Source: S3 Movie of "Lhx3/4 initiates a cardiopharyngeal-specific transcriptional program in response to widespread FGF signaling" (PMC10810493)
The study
The authors work with the tunicate Ciona robusta, an invertebrate chordate, and ask which transcription factor acts together with FGF-activated Ets1/2.b in the progenitors of the heart and pharyngeal muscle. One candidate, the homeobox gene Lhx3/4, is targeted by CRISPR-Cas9 in the founder lineage of these cells, and animals are reared past metamorphosis.

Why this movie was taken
It shows one living juvenile (Stage 6, first ascidian stage, days 7-9) electroporated as an embryo with Mesp>Cas9 (Cas9 driven in the founder lineage) and guide RNAs against Lhx3/4. Such transgenes are often inherited mosaically. Animals were first selected for a fluorescent co-electroporation marker (PC2>Kaede), which is not shown here. Single grey transmitted-light panel, Zeiss LSM 980; no fluorescence, labels, clock or scale bar seen in the first and last frames. Frame interval and scale are not stated. At this stage the heart normally lies next to the stomach and consists of an outer pericardial sphere around a one-cell-layer myocardial tube that contracts in regular peristaltic waves. Control animals were filmed separately.

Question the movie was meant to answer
What do the form and movement of the heart look like in this juvenile?

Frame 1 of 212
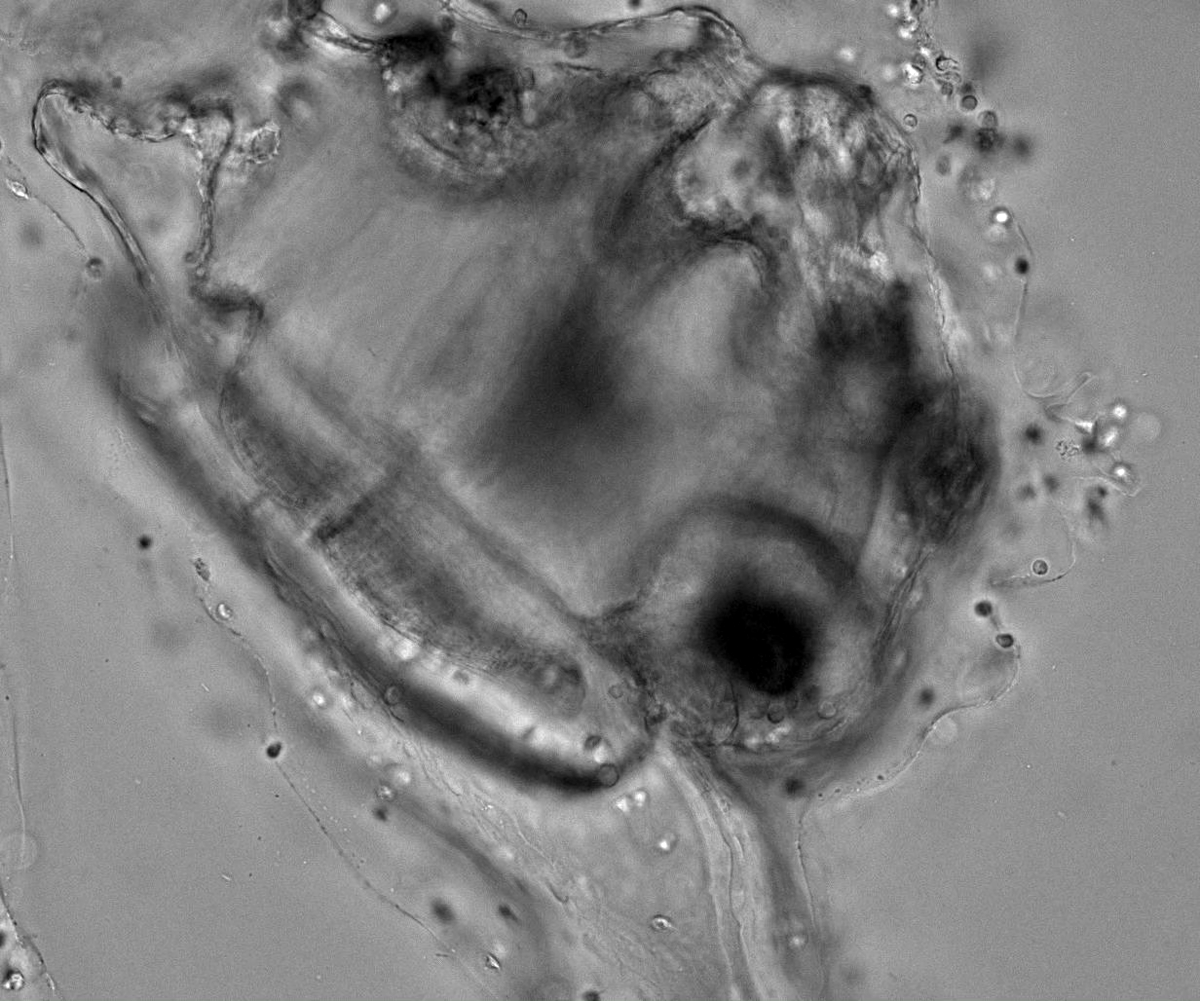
This is a living Ciona juvenile, a filter feeder whose cilia draw water through the pharynx while the endostyle secretes the mucus that traps food. The endostyle is probably the long, finely cross-striated band along the ventral side. The rounded chamber with dense contents near the base of the stalk is most likely the stomach, with gut continuing up the opposite flank. Round cells in the clear space beneath the endostyle look like hemocytes in the open circulation.

The heart should lie beside the stomach, near the posterior end of the endostyle. Normally its one-cell-layer myocardial tube, enclosed by the pericardium, drives blood by peristalsis, and in ascidians generally the beat periodically reverses direction. Both layers descend from Mesp-expressing founder cells, where FGF-activated Ets1/2.b helps set heart and pharyngeal muscle progenitors apart. Cas9 in this lineage tests whether Lhx3/4 is needed too, though mosaic inheritance may leave some cells unedited.

The animal has metamorphosed, with its major organs and stalk in place, so any defect is not a general failure of development. Where the heart belongs, a compact patch of granular tissue fills the angle between endostyle and stomach, about half as wide as the stomach. A thin curved wall bounds it on the stomach side and is probably pericardium. I cannot trace an open myocardial tube inside it, but overlapping tissue and focus could hide one. Contraction cannot be judged from one still.

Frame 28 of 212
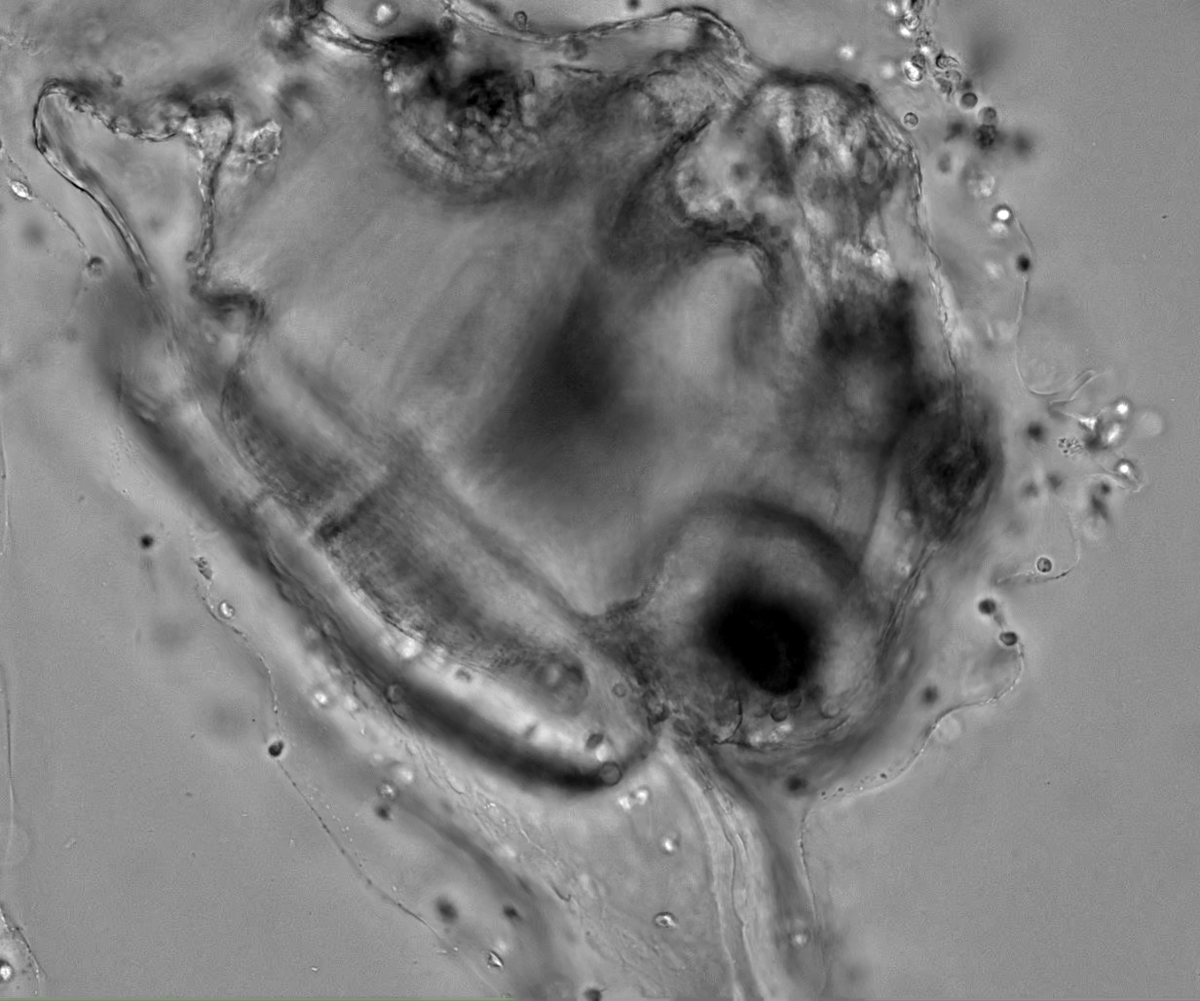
The juvenile's heart region is beating. The tissue between the endostyle's posterior end and the stomach twitches as one small patch at frames 4–6, 10–11, 15–16, 20–21 and 24–25, and starts again at 28, so roughly once every four to six frames. Each twitch lasts about two frames and is followed by a return to the same resting shape. Some Mesp-lineage tissue has therefore probably become contractile myocardium despite the Lhx3/4 guides, either because those cells escaped editing or because Lhx3/4 is not needed for contractility itself.

The movement is small and does not look like peristalsis. No open tube is seen narrowing and refilling, and the tissue moves almost at once throughout the patch. The probable hemocytes beneath the endostyle and along the stomach base hold their places through these beats, so they drive little blood that I can see, although attached cells would look the same. The slow drift of the whole animal is separate from this rhythm. With no stated frame interval, I cannot convert it to a heart rate.

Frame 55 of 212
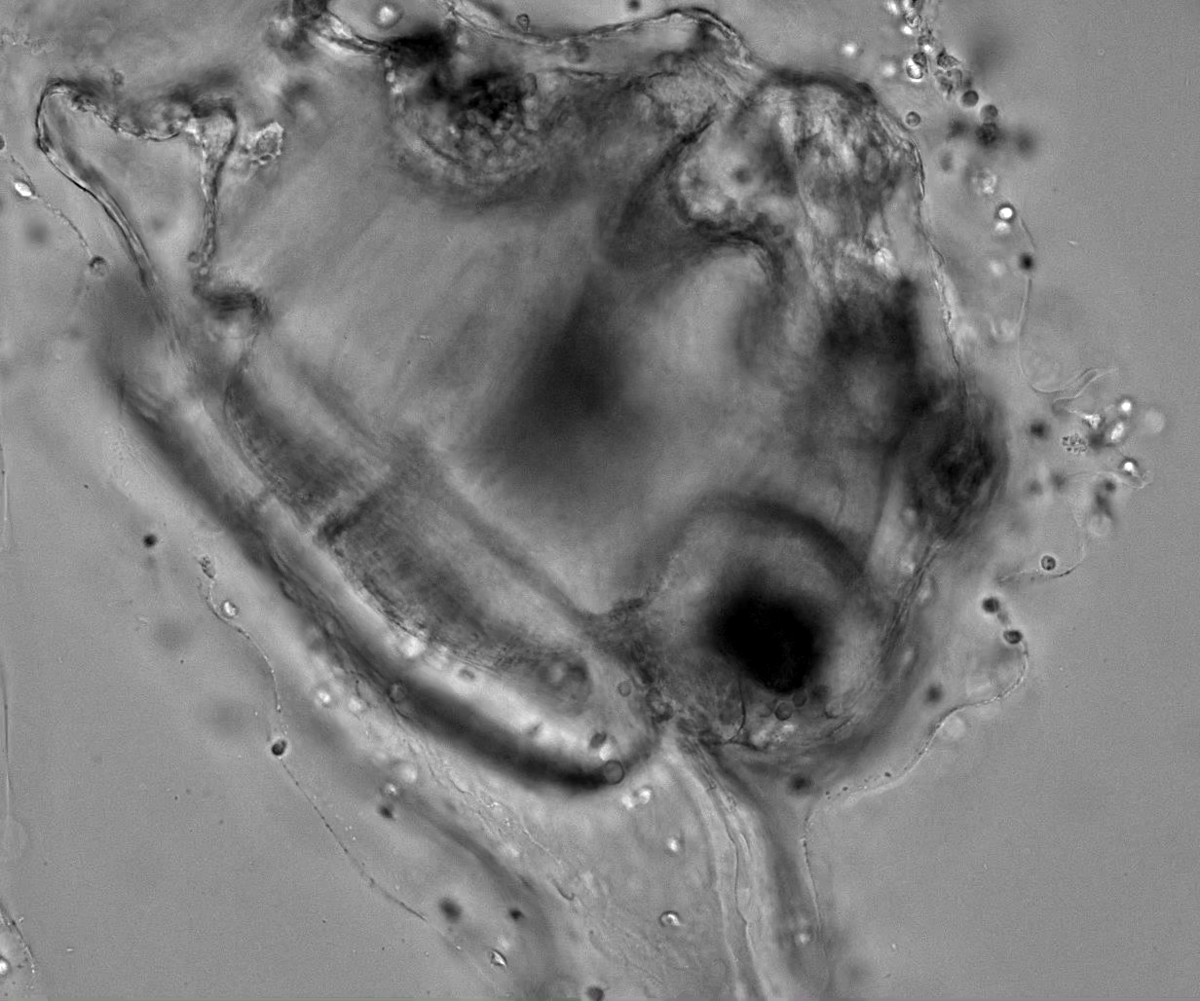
The juvenile's heart region keeps twitching, with contractions at frames 28–29, 33–34, 40–41, 46–47 and 53–54. The spacing widens from about five frames to about seven, so the rhythm is slowing. In each beat the base of the patch is drawn toward the stomach by only about 2% of the patch's width, while the end beside the endostyle shifts slightly toward it, and the thin curved wall barely bulges. This fits a small group of contractile cells tugging on their surroundings.

The base sometimes moves a fraction of a frame before the centre, as near frames 40 and 46, but no constriction travels along a tube. The probable hemocytes around the stomach base and beneath the endostyle are at most nudged and return, with no net transport. Weak or poorly organised myocardium would explain contraction without visible blood flow, though part of the heart may lie out of focus. The siphons hold their posture, so this interval does not test the pharyngeal muscle that shares the founder lineage.

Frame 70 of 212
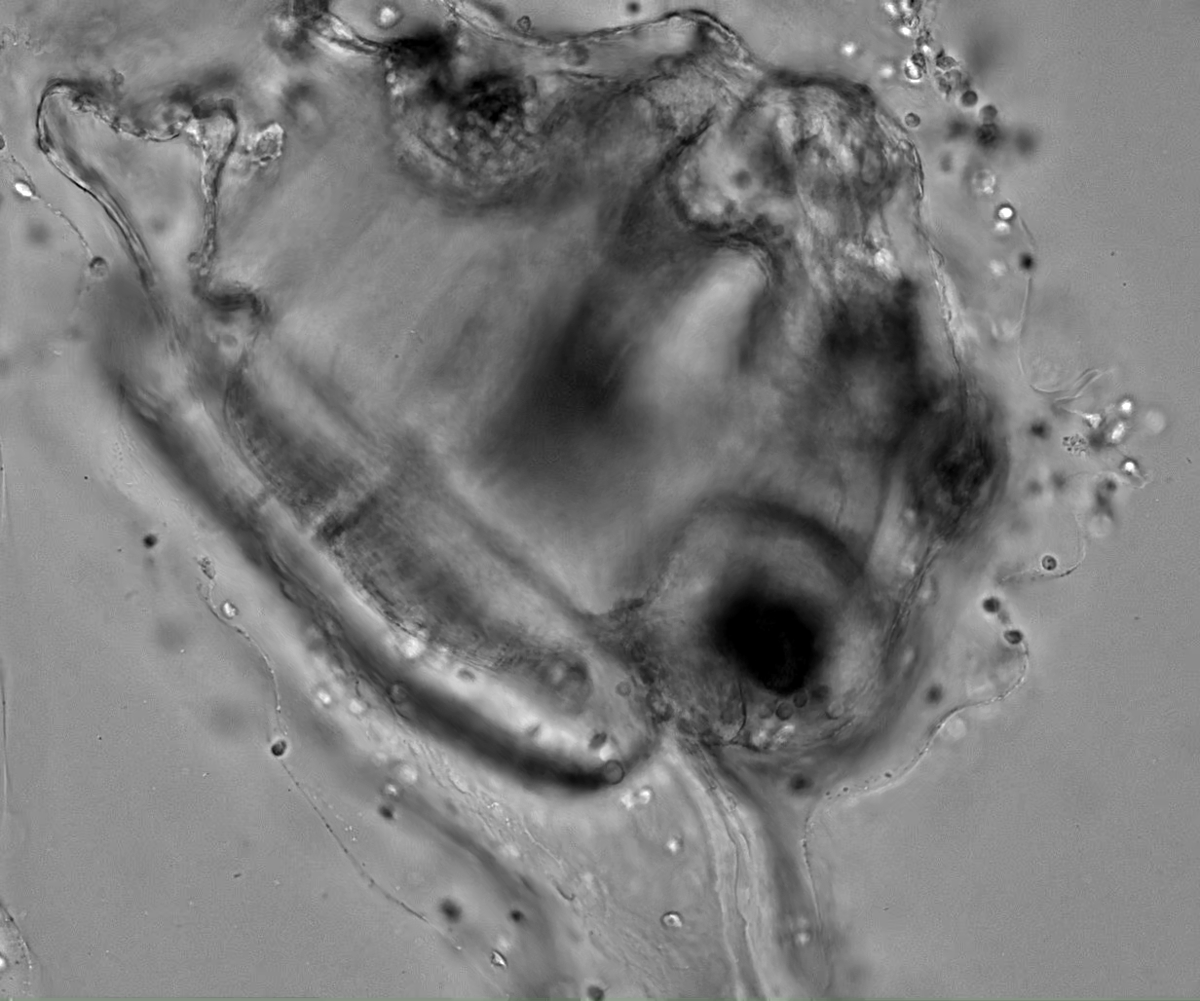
The juvenile's heart region pauses, and its branchial cilia then stop beating. After the last twitch just before this interval, the patch beside the stomach stays in its relaxed shape throughout, the first long rest so far. Ascidian hearts can pause, for example around reversals, so the rest by itself is not a defect.

At frame 69 the clear space beneath the probable atrial siphon, previously blurred and flickering, abruptly becomes a bright, sharply bordered wedge, and its flicker falls nearly to the level of still tissue. This space is probably a gill slit lined with beating cilia. Sudden ciliary arrest would explain the sharp edge, because motionless cilia no longer blur it. In other ascidians, strong mechanical stimulation stops the stigmatal cilia as part of the squirting reflex [PMC10973136]. I cannot tell whether the animal was stimulated here. The slit wall may also have moved a little, so some muscle contraction is possible, but the siphon rim, endostyle and stomach stay in place.

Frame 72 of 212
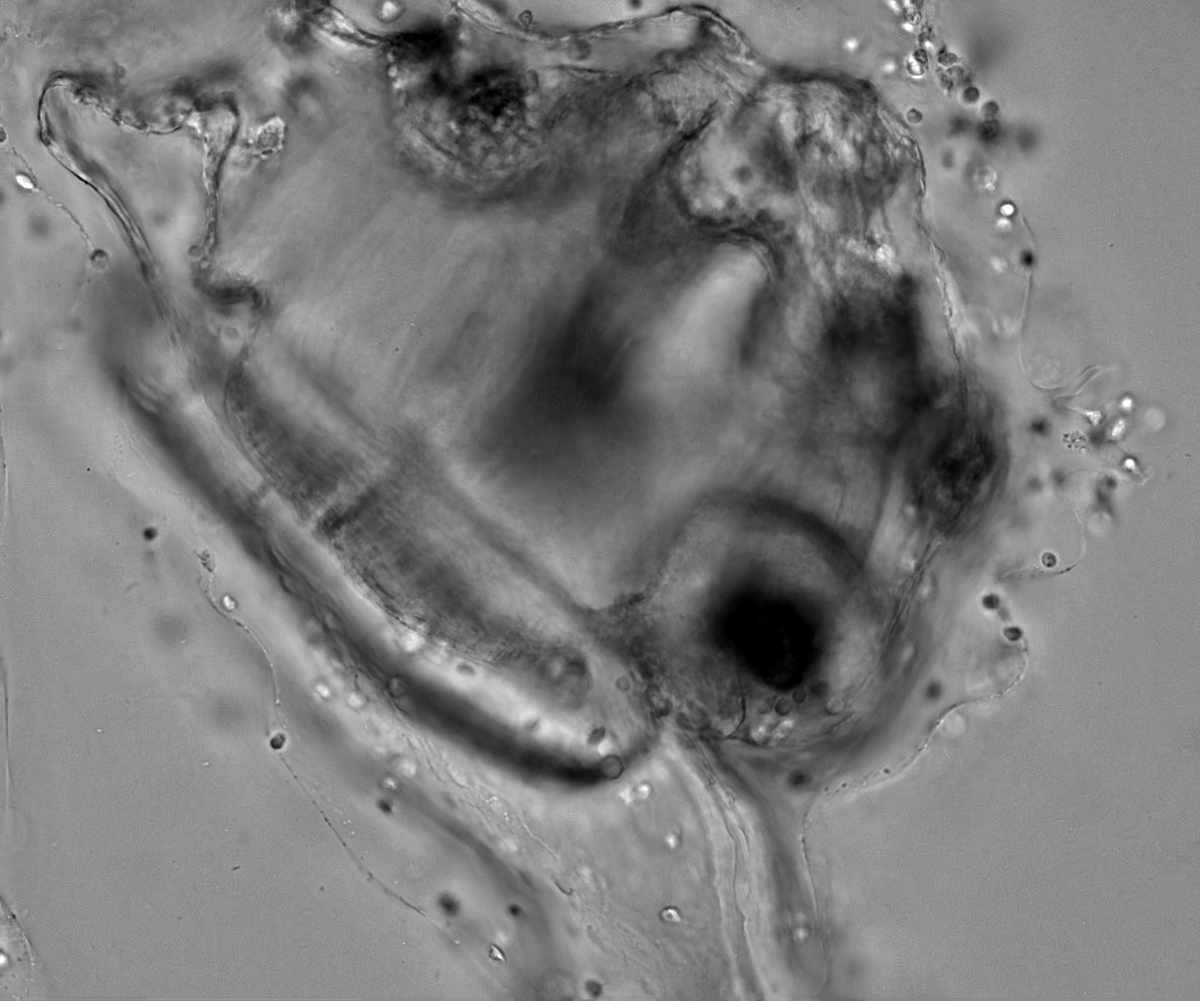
The whole juvenile jerks. Within two frames every part shifts away from the stalk, at first almost equally and then farther at the oral siphon end than at the stomach and opposite flank, so the body moves and tilts on its stalk by about 1% of its length. Because the organs keep their shapes, I see no local contraction. A pull by body-wall or stalk muscle, or a knock to the dish, could both do this.

The jerk follows two frames after the gill-slit cilia appeared to stop, and the slit stays sharp and still. In ascidians a squirt combines siphon and body-wall contraction with ciliary arrest [PMC10973136], so a protective reflex is plausible, although neither siphon visibly closes. The heart patch is only carried along and does not beat in these two steps. The probable hemocytes also move with the tissue around them.

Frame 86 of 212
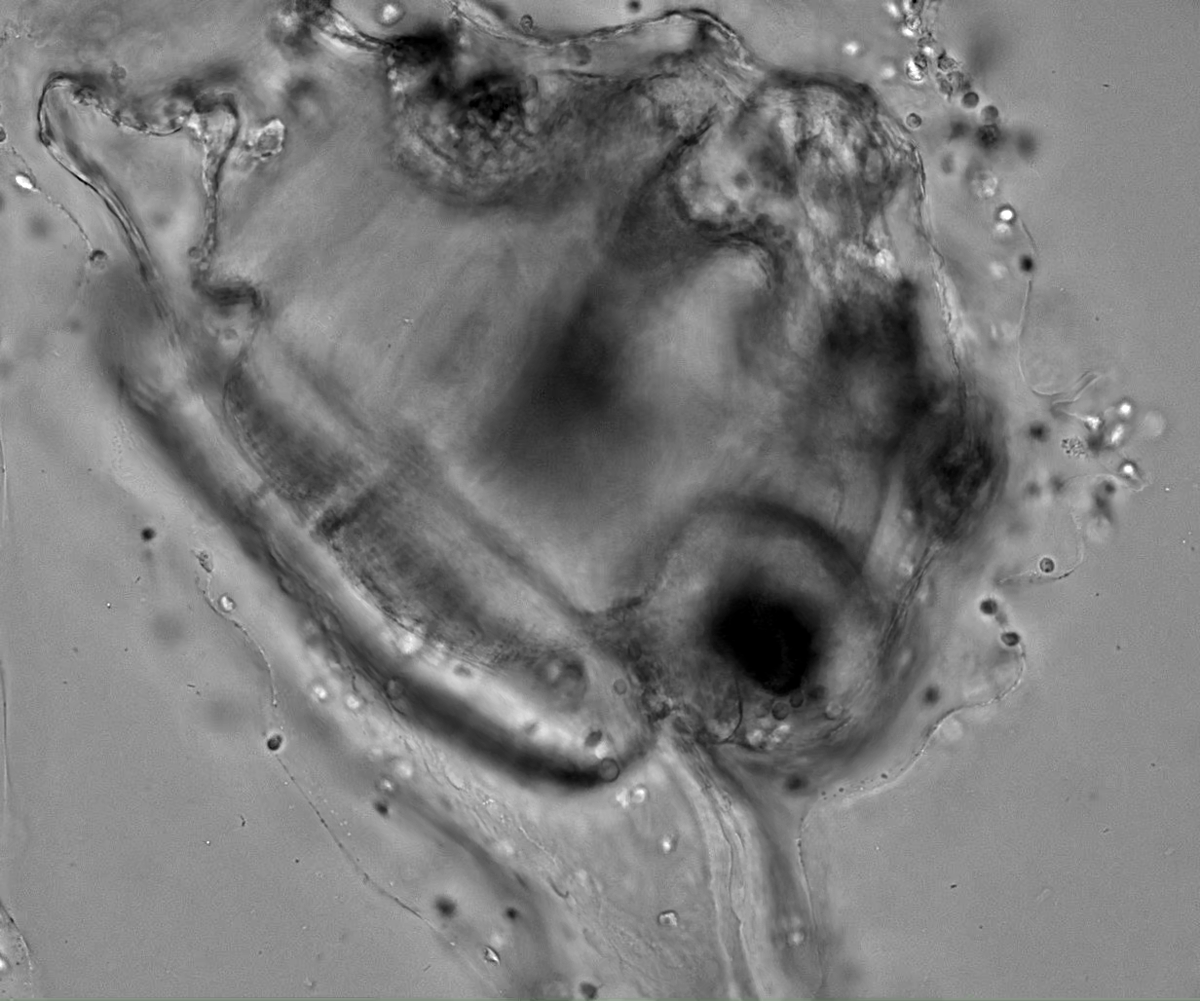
The juvenile's heart region starts beating again after its pause. It twitches at frames 73–74 and 81–82, and another twitch begins at frame 86. The first comes just after the body jerk, about 20 frames after the previous beat. The jerk could have triggered it mechanically, or the pause may simply have ended, and one coincidence cannot decide. The beats keep the same small form: the base of the patch is drawn toward the stomach and returns within about two frames, with no tube seen emptying and no shared movement of the probable hemocytes.

The gill-slit cilia also restart. The space beneath the probable atrial siphon stays sharp and still until about frame 77, then blurs and flickers again between frames 78 and 80. Cilia that stop abruptly and then resume fit a temporary arrest, so the branchial feeding cilia remain controllable in this animal. The stomach side settles back after the jerk, while the oral siphon end keeps most of its new position.

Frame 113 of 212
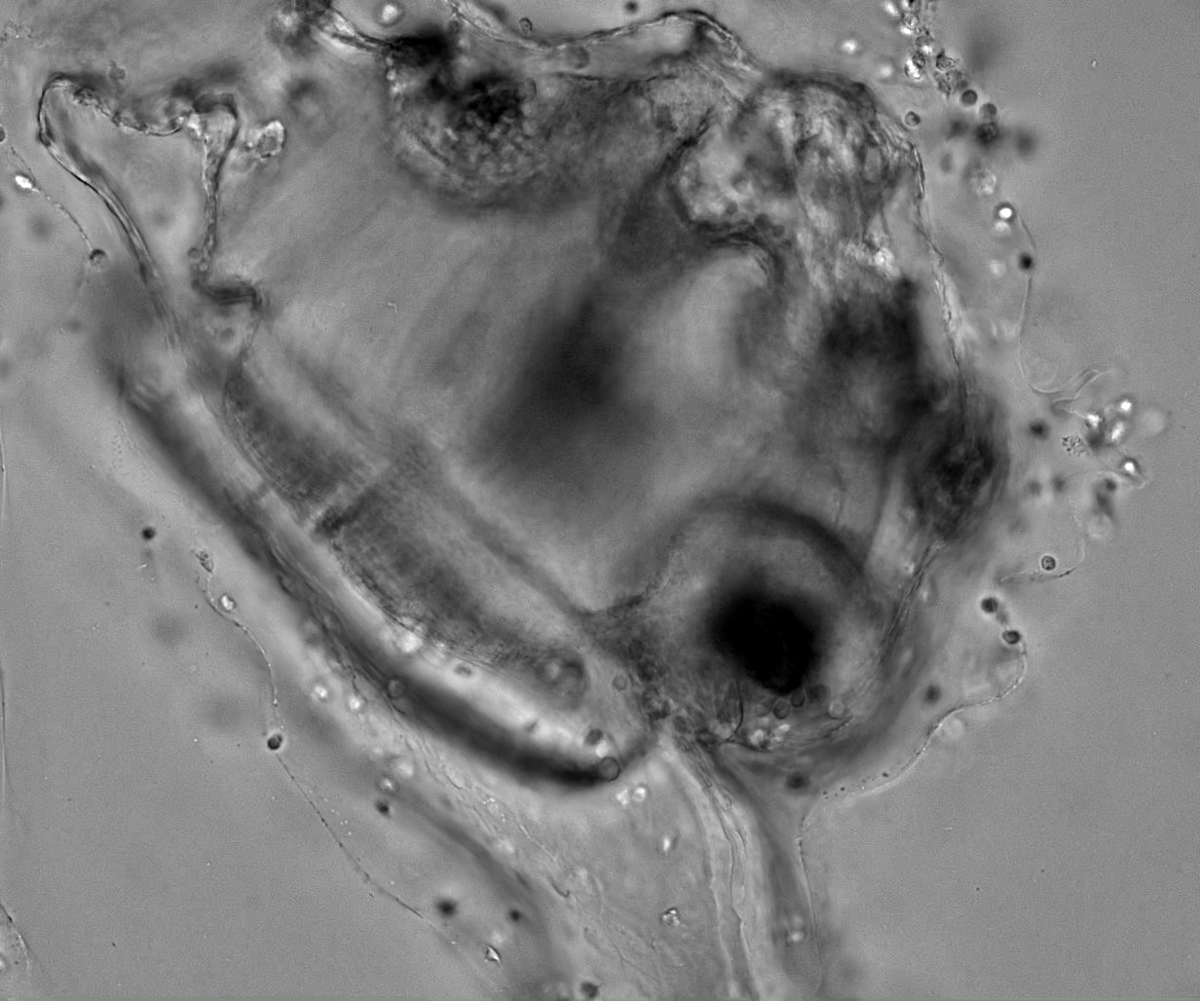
The juvenile's heart region beats repeatedly, at frames 86–87, 92–94, 99–101 and 105–106, then rests to the end of the interval. The beats are six or seven frames apart, and each moves the same patch between the endostyle's posterior end and the stomach and lets it relax to the same shape. The resumed rhythm confirms that contractile tissue is present.

The order of movement is not constant. The base of the patch moves slightly before the centre in the beats at 92 and 99, but the centre clearly leads at 105. These leads are less than about one frame, so they may be only partly resolved. They could reflect beats starting at different sites, without one steady wave along a tube. The arched stomach wall keeps its outline, and the probable hemocytes at the stomach base and beneath the endostyle keep their neighbours, so beating still moves no blood visibly. Meanwhile the gill-slit space beneath the probable atrial siphon flickers continuously, as expected of beating cilia.

